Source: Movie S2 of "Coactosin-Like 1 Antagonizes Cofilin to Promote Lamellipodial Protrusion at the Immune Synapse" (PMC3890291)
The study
The authors deplete COTL1 from Jurkat T cells (a human T cell line) with a short hairpin RNA, in some cases putting back normal or mutant COTL1, and study the actin cytoskeleton at the immune synapse, the contact between a T cell and an antigen-presenting cell.

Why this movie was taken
It is the COTL1-depleted condition (shCOTL1), to be compared with cells given empty vector. The Jurkat cell stably expresses GFP-actin (green, reports actin). The partner is a Raji B cell stained with CMAC (blue) and loaded with the superantigen SEE, which stimulates the T cell. Transfected T cells were chosen by mCherry, which has no separate panel here. Panels: top left, CMAC; top right, GFP-actin; bottom left, transmitted light (apparently DIC); bottom right, merge. Live confocal imaging at 37°C, started when the T cell touched the B cell; one image every 20 s for about 33 min. No clock is printed. Scale bar 10 µm.

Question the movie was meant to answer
In a T cell depleted of COTL1, how do actin distribution and cell shape at the contact with the B cell behave over time?

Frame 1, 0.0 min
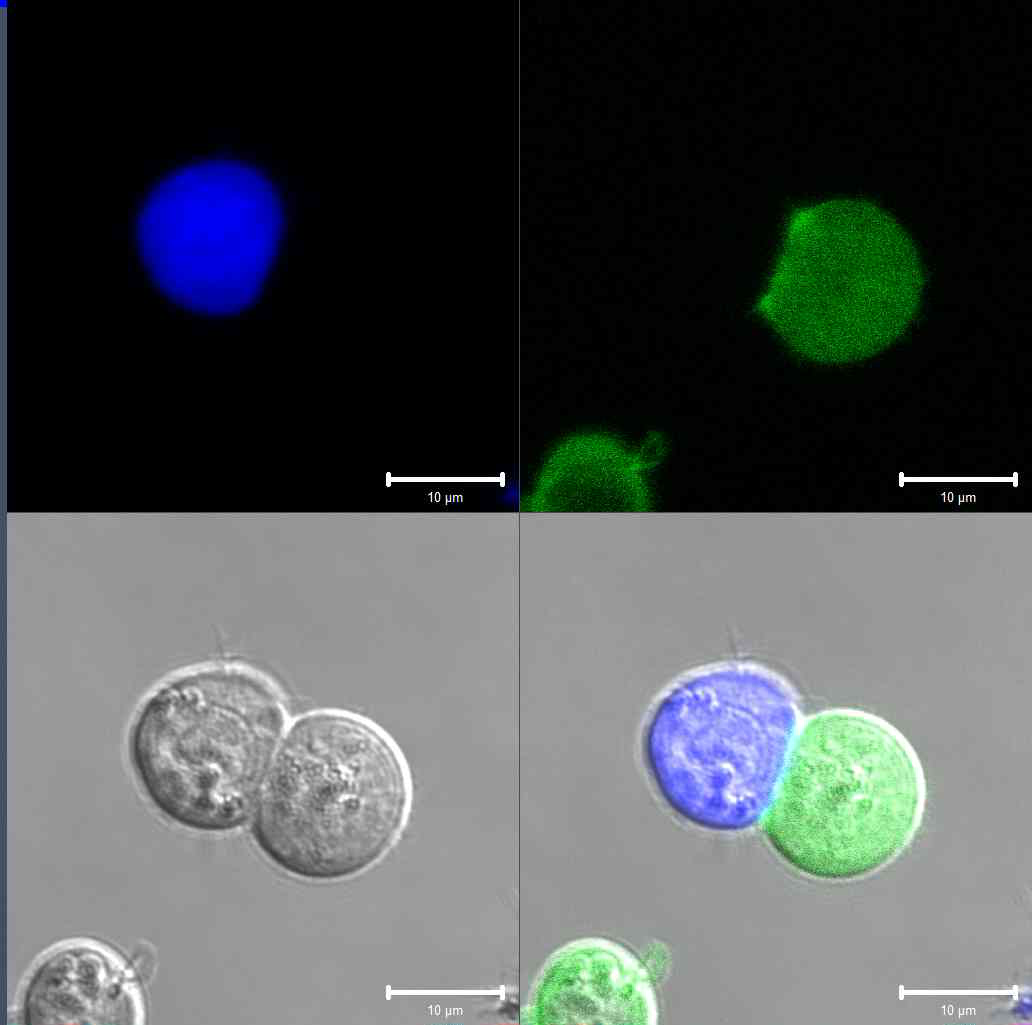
A Jurkat T cell is meeting a Raji B cell carrying SEE, a superantigen that bridges MHC class II on the B cell to the T-cell receptor. In T cells generally, receptor signalling through Vav, Rac and WAVE2 drives Arp2/3 to build branched actin at the contact. This spreads a lamellipodium over the partner, and the actin then typically clears from the centre into a peripheral ring whose inward flow carries receptor clusters. COTL1 binds actin filaments and, in biochemical work, opposes cofilin, which severs and disassembles them. The experiment asks whether a T cell depleted of COTL1 can still build and sustain this actin, and hold its shape at the contact.

The pair is already joined: both cells flatten against each other along roughly 8–9 µm, so adhesion and some early spreading have occurred. GFP-actin concentrates at the two edges of the contact, with less between them, as expected if this optical section cuts through a peripheral ring. The edge near the B cell's lower flank forms a small pointed protrusion. Elsewhere the T cell is round and its GFP-actin diffuse, probably largely unpolymerised monomer. Depletion therefore has not prevented initial actin recruitment here; whether it lasts is still open. A neighbouring GFP-actin cell, without a visible partner, bears a bleb-like protrusion.

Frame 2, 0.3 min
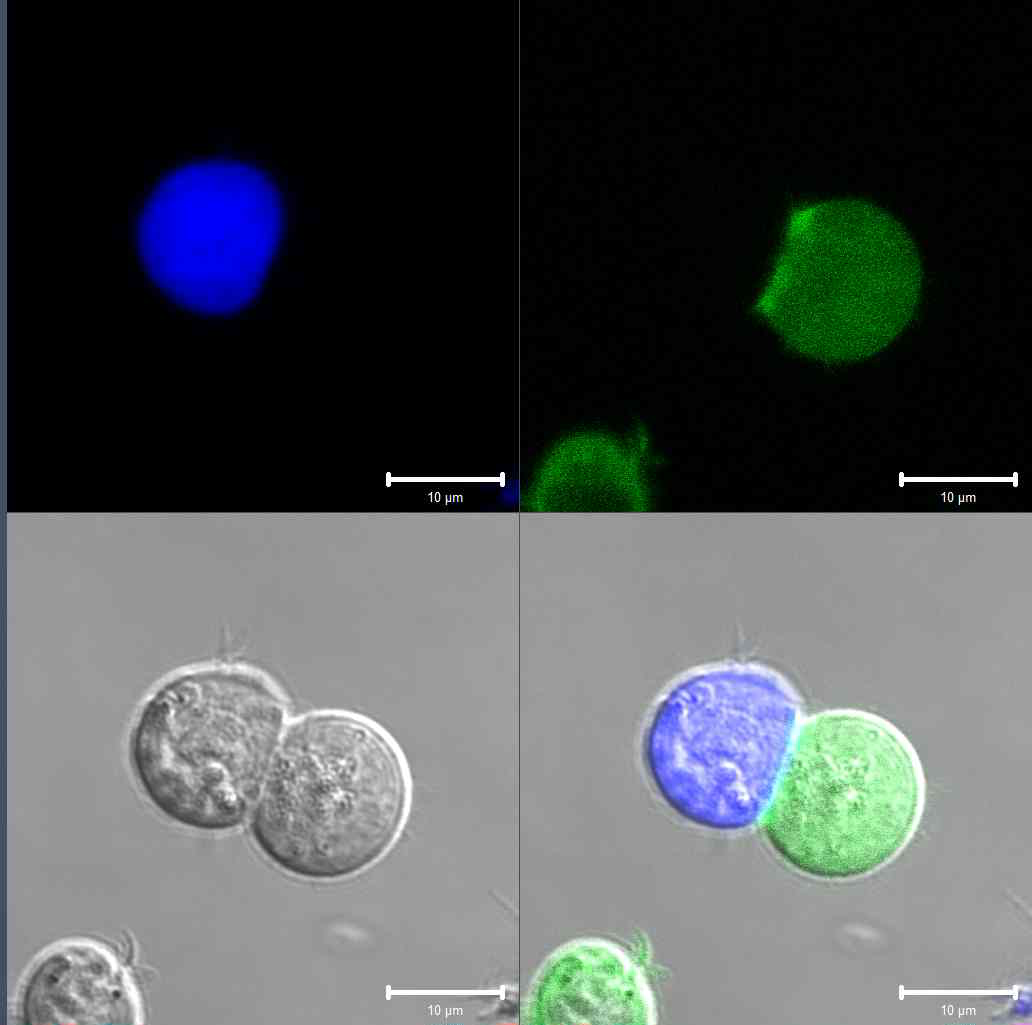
The T cell is still adding actin at the synapse. In 20 s GFP-actin has thickened at both edges of the contact and now runs inward from the edge near the B cell's lower flank as a nearly continuous band, leaving a weaker stretch nearer the other edge. The edge by the B cell's upper flank also puts out a short point along its partner. The contact itself is no longer, so this is probably new polymerisation driven by receptor signalling within an established contact rather than further spreading, though a small focus shift could also change how much of a ring the section cuts. A cleared centre is therefore less certain than I suggested. So far, COTL1 depletion leaves early actin accumulation working here.

The unpartnered neighbour's protrusion now ends in several fine, finger-like projections, so it is more likely an actin-based ruffle than the bleb I proposed. This cell's surface actin can evidently remodel within seconds without a visible B-cell contact.

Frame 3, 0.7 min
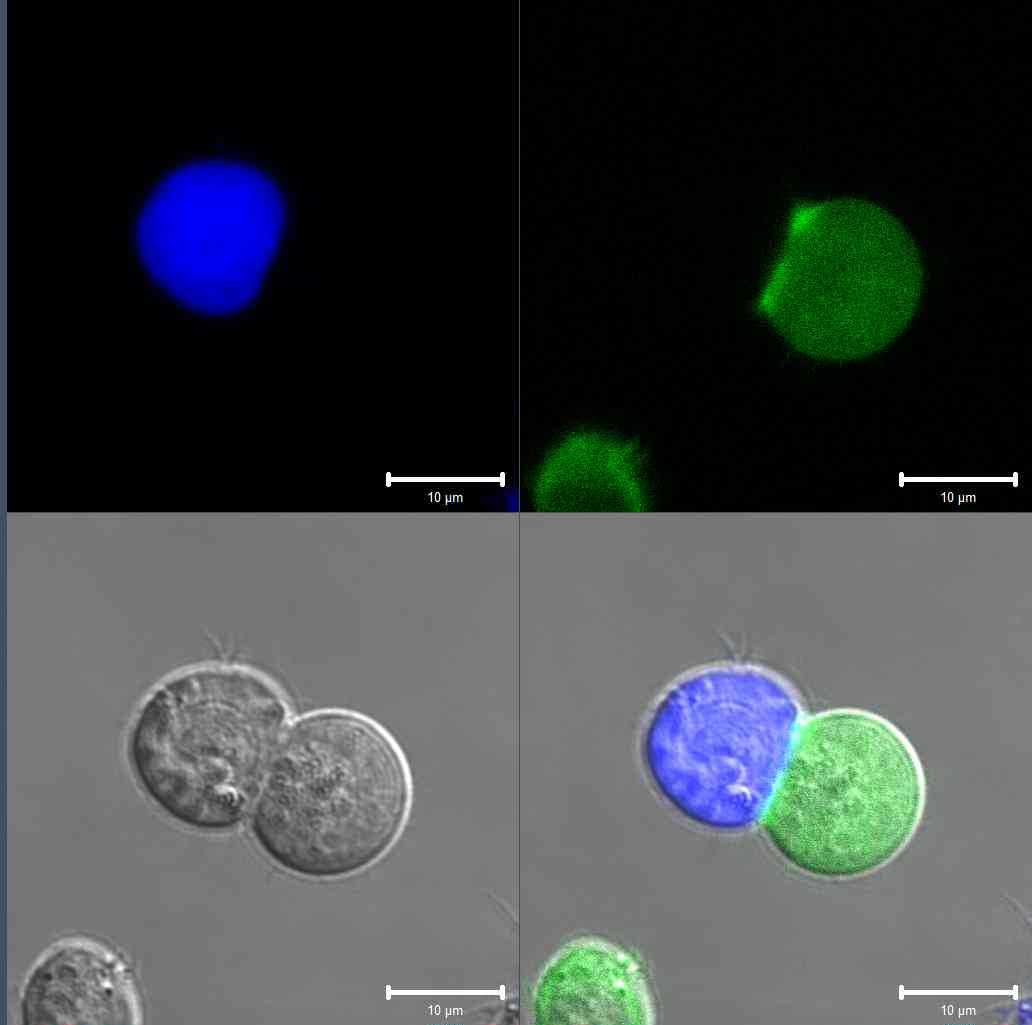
The T cell is still building synaptic actin. GFP-actin in the contact rises by roughly 40% in 20 s, about as fast as before, forming a smoother, brighter band along the half near the B cell's lower flank and a denser wedge at the opposite edge, with a weaker stretch still between them. The contact has not lengthened, and the rest of the T cell remains round and diffuse. Filament assembly is therefore probably outpacing disassembly where receptors are engaged. The weaker stretch lies off-centre, so it could be early clearing or just uneven assembly; one optical section cannot tell. At 40 s, COTL1 depletion has not stopped this build-up, though only later frames can test persistence.

The unpartnered cell's fine projections have largely drawn back or folded, leaving a short actin-containing stub. That rapid turnover fits a transient ruffle, although the projections may partly have swung out of focus.

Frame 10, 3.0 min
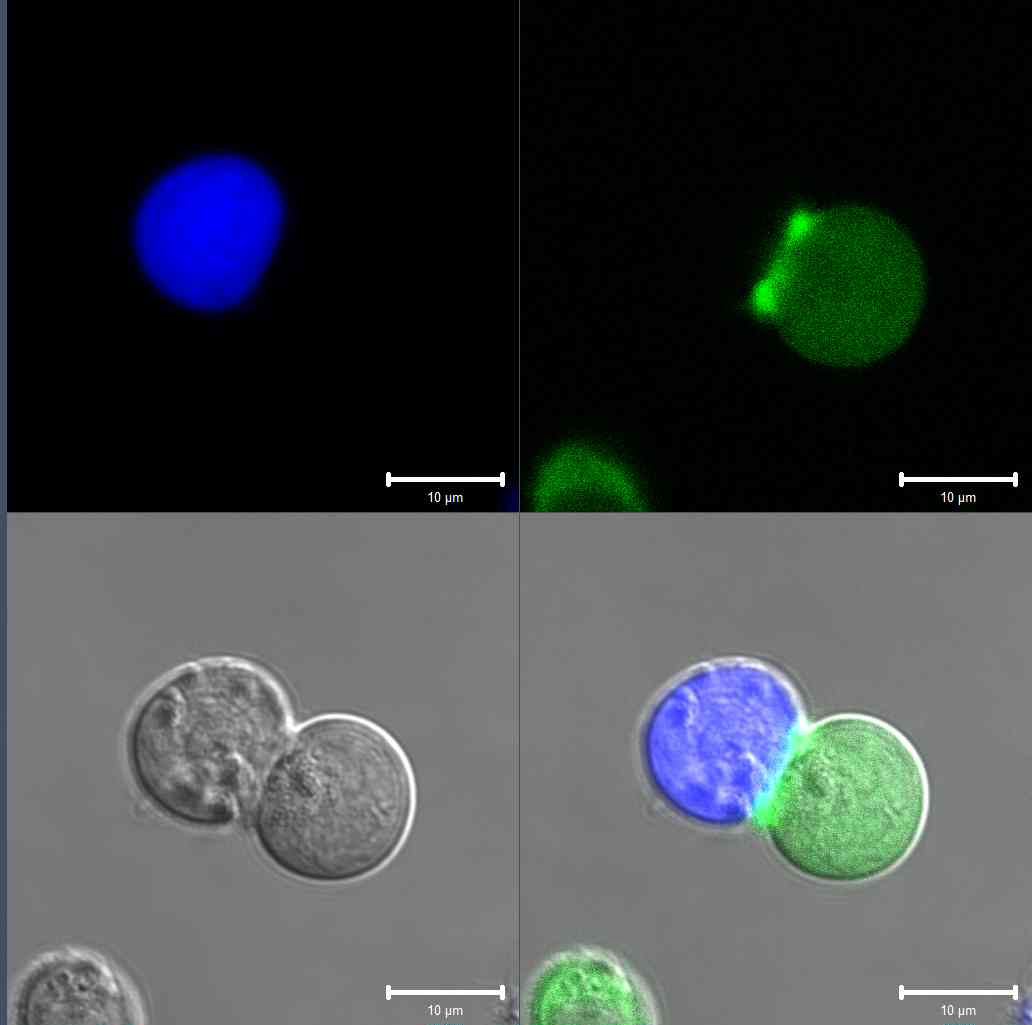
The T cell is concentrating actin at the synapse, most strongly at its rim. GFP-actin brightens progressively at both edges of the contact. The edge near the B cell's lower flank thickens into a dense knob that pushes slightly beyond the round cell body along its partner. The contact barely lengthens, so the new actin probably builds thicker lamellipodial edges through sustained Arp2/3 branching. A weaker band still spans the middle, making a peripheral ring more plausible again, though its centre is not clearly empty. Cytoplasmic GFP-actin dims, which fits monomer being drawn into filaments but could also be bleaching. At 3 min, COTL1 depletion still has not prevented actin accumulation.

The T cell's granular organelles now lie closer to the contact, possibly early polarisation toward the B cell, although a focus shift could contribute.

The unpartnered cell re-extended its projections by about 1 min, then lost them by about 2.5 min, so the earlier retraction was only temporary.

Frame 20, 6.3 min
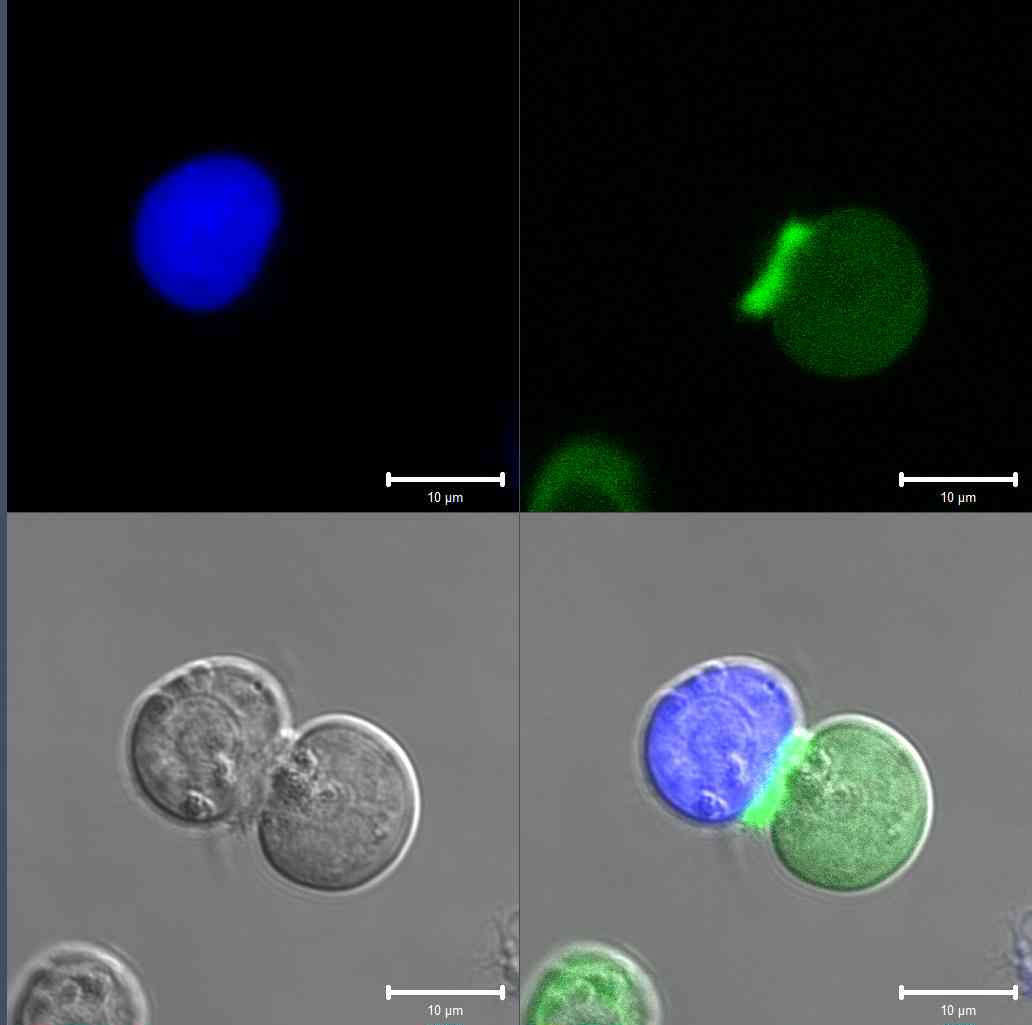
The T cell is filling in the middle of its synapse while keeping the most actin at its rim. From about 3.7 min GFP-actin strengthens between the two rim accumulations, and by about 5.3 min they join into one continuous band, roughly 2 µm deep, although its middle is still about a quarter dimmer than the rims at 6.3 min. The contact stays near 9 µm, so the cell is probably thickening a branched network behind an already spread edge, with assembly exceeding disassembly early on and the total levelling off after about 5 min. This rim-weighted profile still fits a section through a ring with a partly filled centre; nothing clears. Whether such filling reflects COTL1 loss needs the vector control.

Beside the B cell's lower flank, the band now reaches beyond the round T-cell body as a lamellipodium-like shelf, with rough, ruffled membrane there. The body itself does not flatten further.

Granules and vesicles stay gathered behind the synapse and are more conspicuous, supporting polarisation. Cytoplasmic GFP-actin dims further, but the unpartnered cell also dims somewhat, so bleaching probably contributes alongside recruitment.

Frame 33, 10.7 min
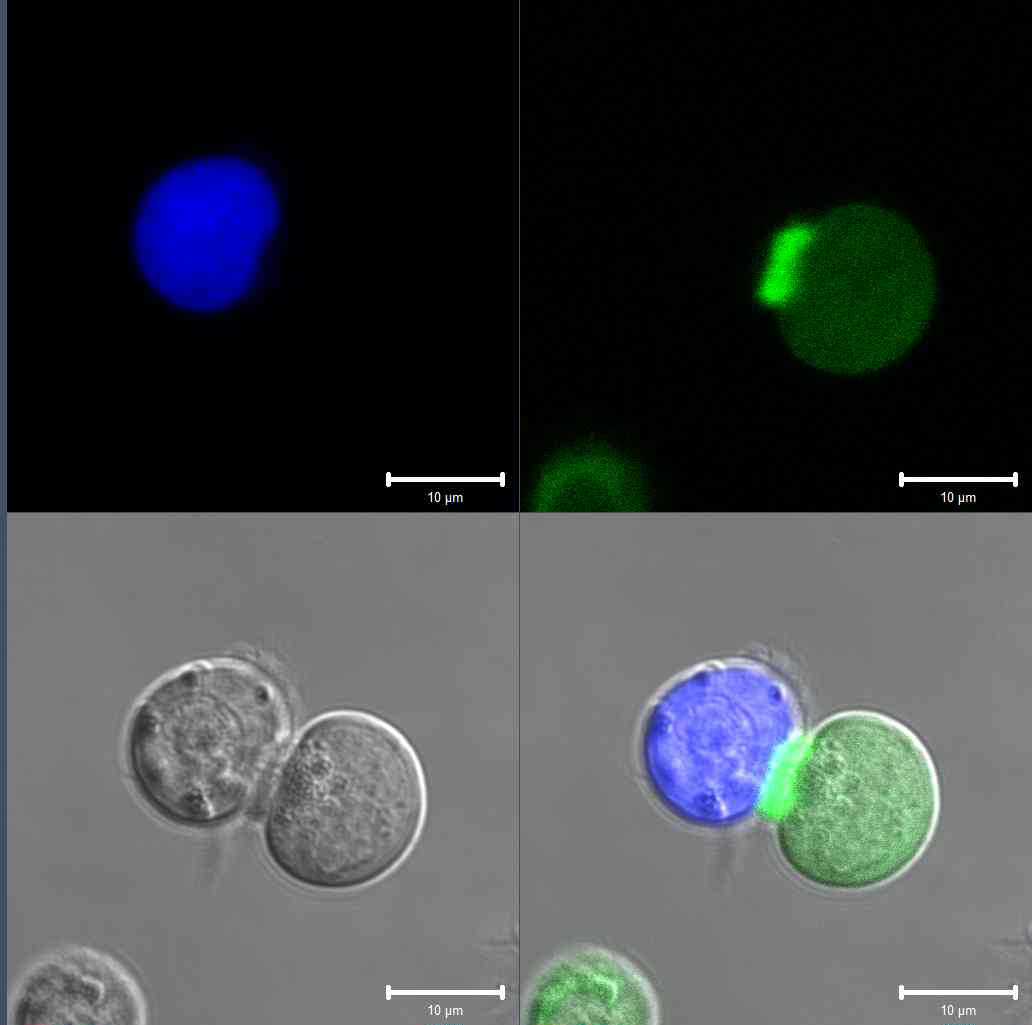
The T cell has stopped extending over its partner and is pulling its synaptic actin into a shorter, deeper and now evenly filled pad. Between 6.3 and about 8.7 min it withdraws most of the shelf beside the B cell's lower flank, and the GFP-actin band shortens from about 9.5 to 8 µm while deepening to roughly 2.5–3 µm. Its middle catches up with the rims, so the GFP-actin is nearly uniform by 10.7 min, when the total in the contact is around its highest yet. Edge protrusion has probably slowed while inward flow and myosin II contraction, which follow spreading in other T cells, pack the network together; a slight rotation of the pair could also foreshorten it. The two rims have merged without any centre clearing, and COTL1 depletion has not caused collapse by nearly 11 min.

The B cell's contact face becomes slightly concave, suggesting that the T cell's actin pad presses into it. From about 8 min the B cell itself ruffles its membrane on the upper flank; these folds carry no GFP-actin, so they are probably not T-cell protrusions. A blurred process also extends beneath the B cell, probably outside the focal plane. The T cell's vesicles remain near the synapse.

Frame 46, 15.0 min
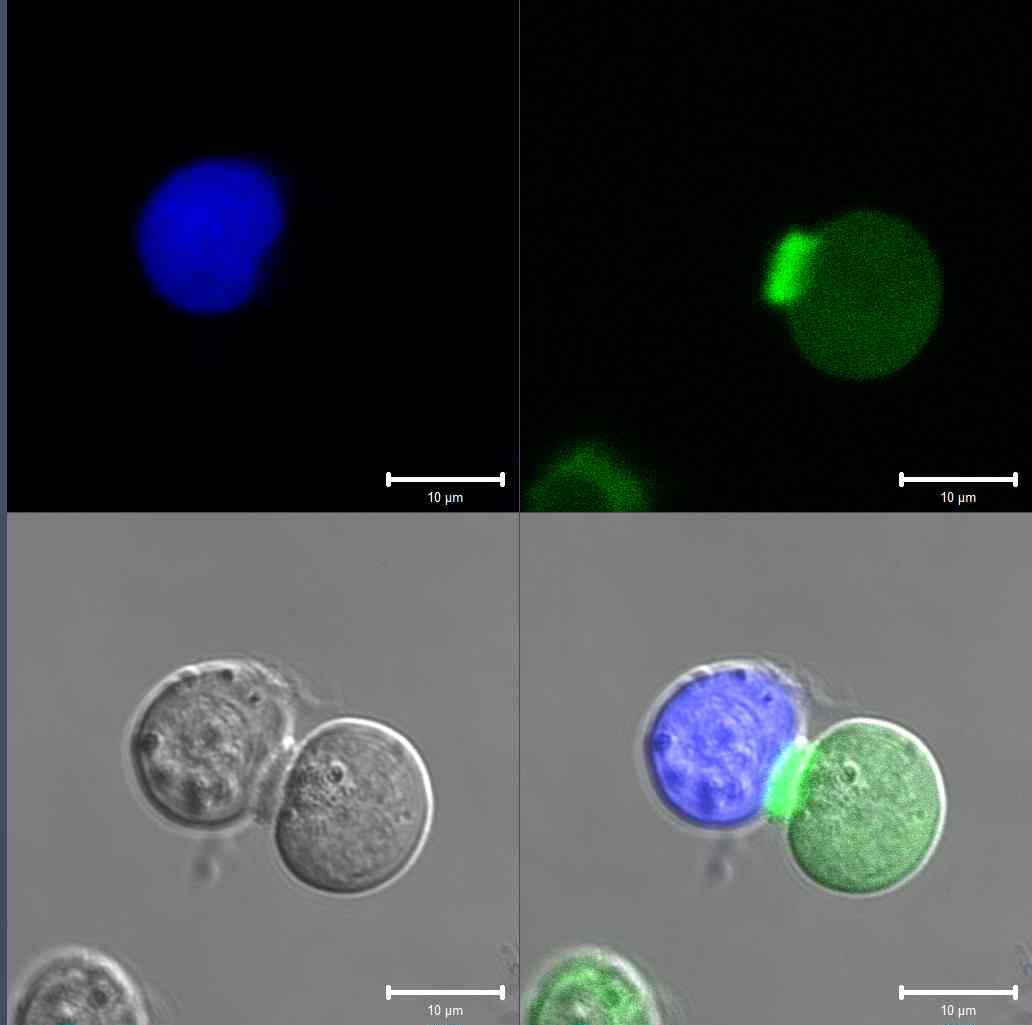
The T cell is sustaining its synaptic actin while its body draws back and rounds up behind it. The GFP-actin band shortens slightly, to roughly 7 µm, and stays bright and about 3 µm deep with no cleared centre. It now stands out as a broad neck between the two cells, because the T-cell body has shifted away from the B cell by slightly more than the pad has. Cortical tension is probably rounding the body while adhesion, likely integrin-based, holds the actin-rich contact in place; a small rotation could exaggerate the neck. At 15 min, COTL1 depletion has not caused actin loss, but the cell is not flattening broadly over its partner. Only the vector control can show whether that narrow contact is abnormal.

The B cell stays indented at the contact. Its upper-flank folds now reach outward and carry faint CMAC, as does a process beneath it, supporting B-cell origin. The T cell's vesicles remain clustered behind the synapse, so its polarity persists.

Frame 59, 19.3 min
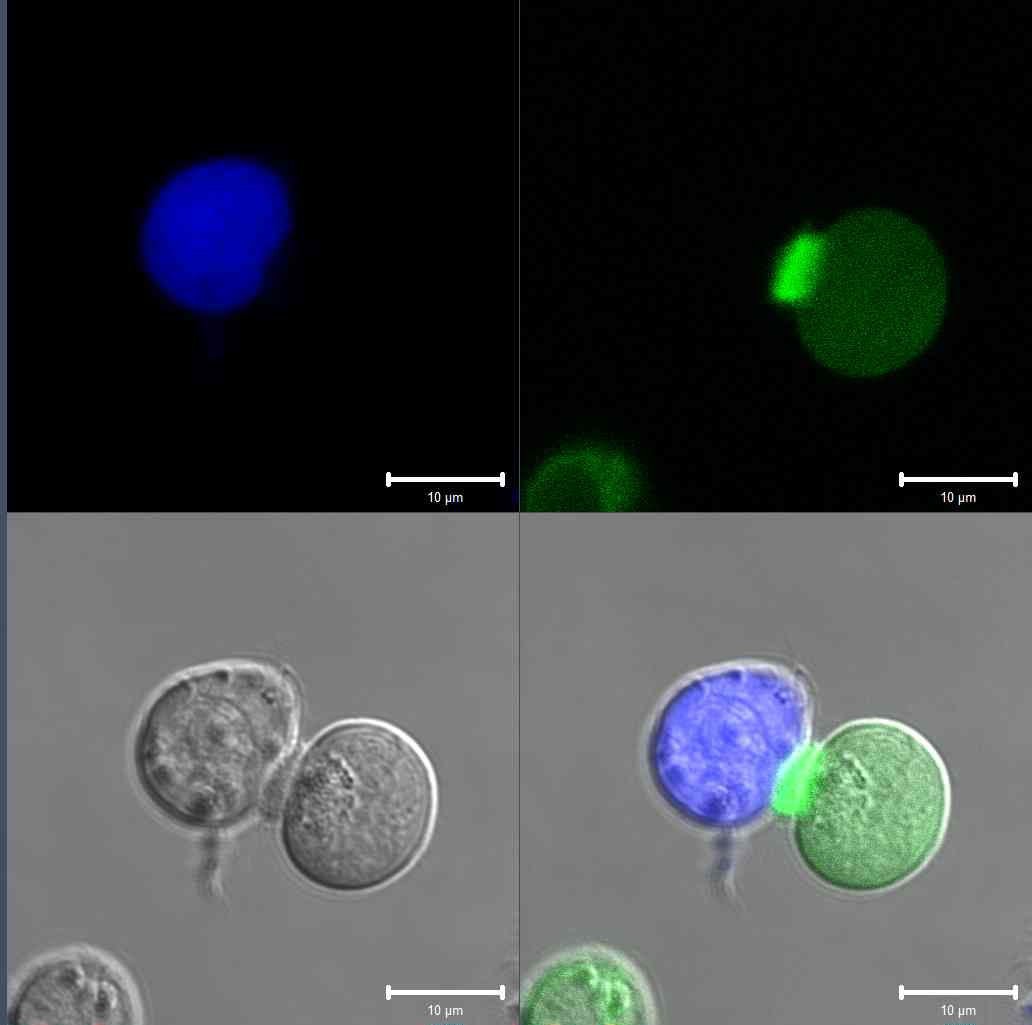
The T cell has settled into a near steady state, keeping its synaptic actin in place without spreading further. The GFP-actin pad stays bright, about 3 µm deep and filled through its centre, and at roughly 6.5–7 µm long it is at most slightly shorter. The neck also persists with little further withdrawal of the body. Holding this shape for over four minutes probably takes continued assembly balanced by disassembly, although a slowly exchanging, stable network would look the same. At 19 min, COTL1 depletion still has not caused this actin to collapse. The T cell's vesicles remain grouped behind the pad, so its polarity toward the B cell lasts too.

The B cell is more active: its lower process lengthens to about 6 µm, carrying faint CMAC and ending in fine filaments, so it is a cytoplasm-containing extension of that cell. Its upper-flank folds reach outward until about 16 min, then largely draw back or fold against the cell. The unpartnered cell ruffles again near 17.3 min, with its projections gone by 18 min, showing that actin turnover away from a visible contact is still brisk.

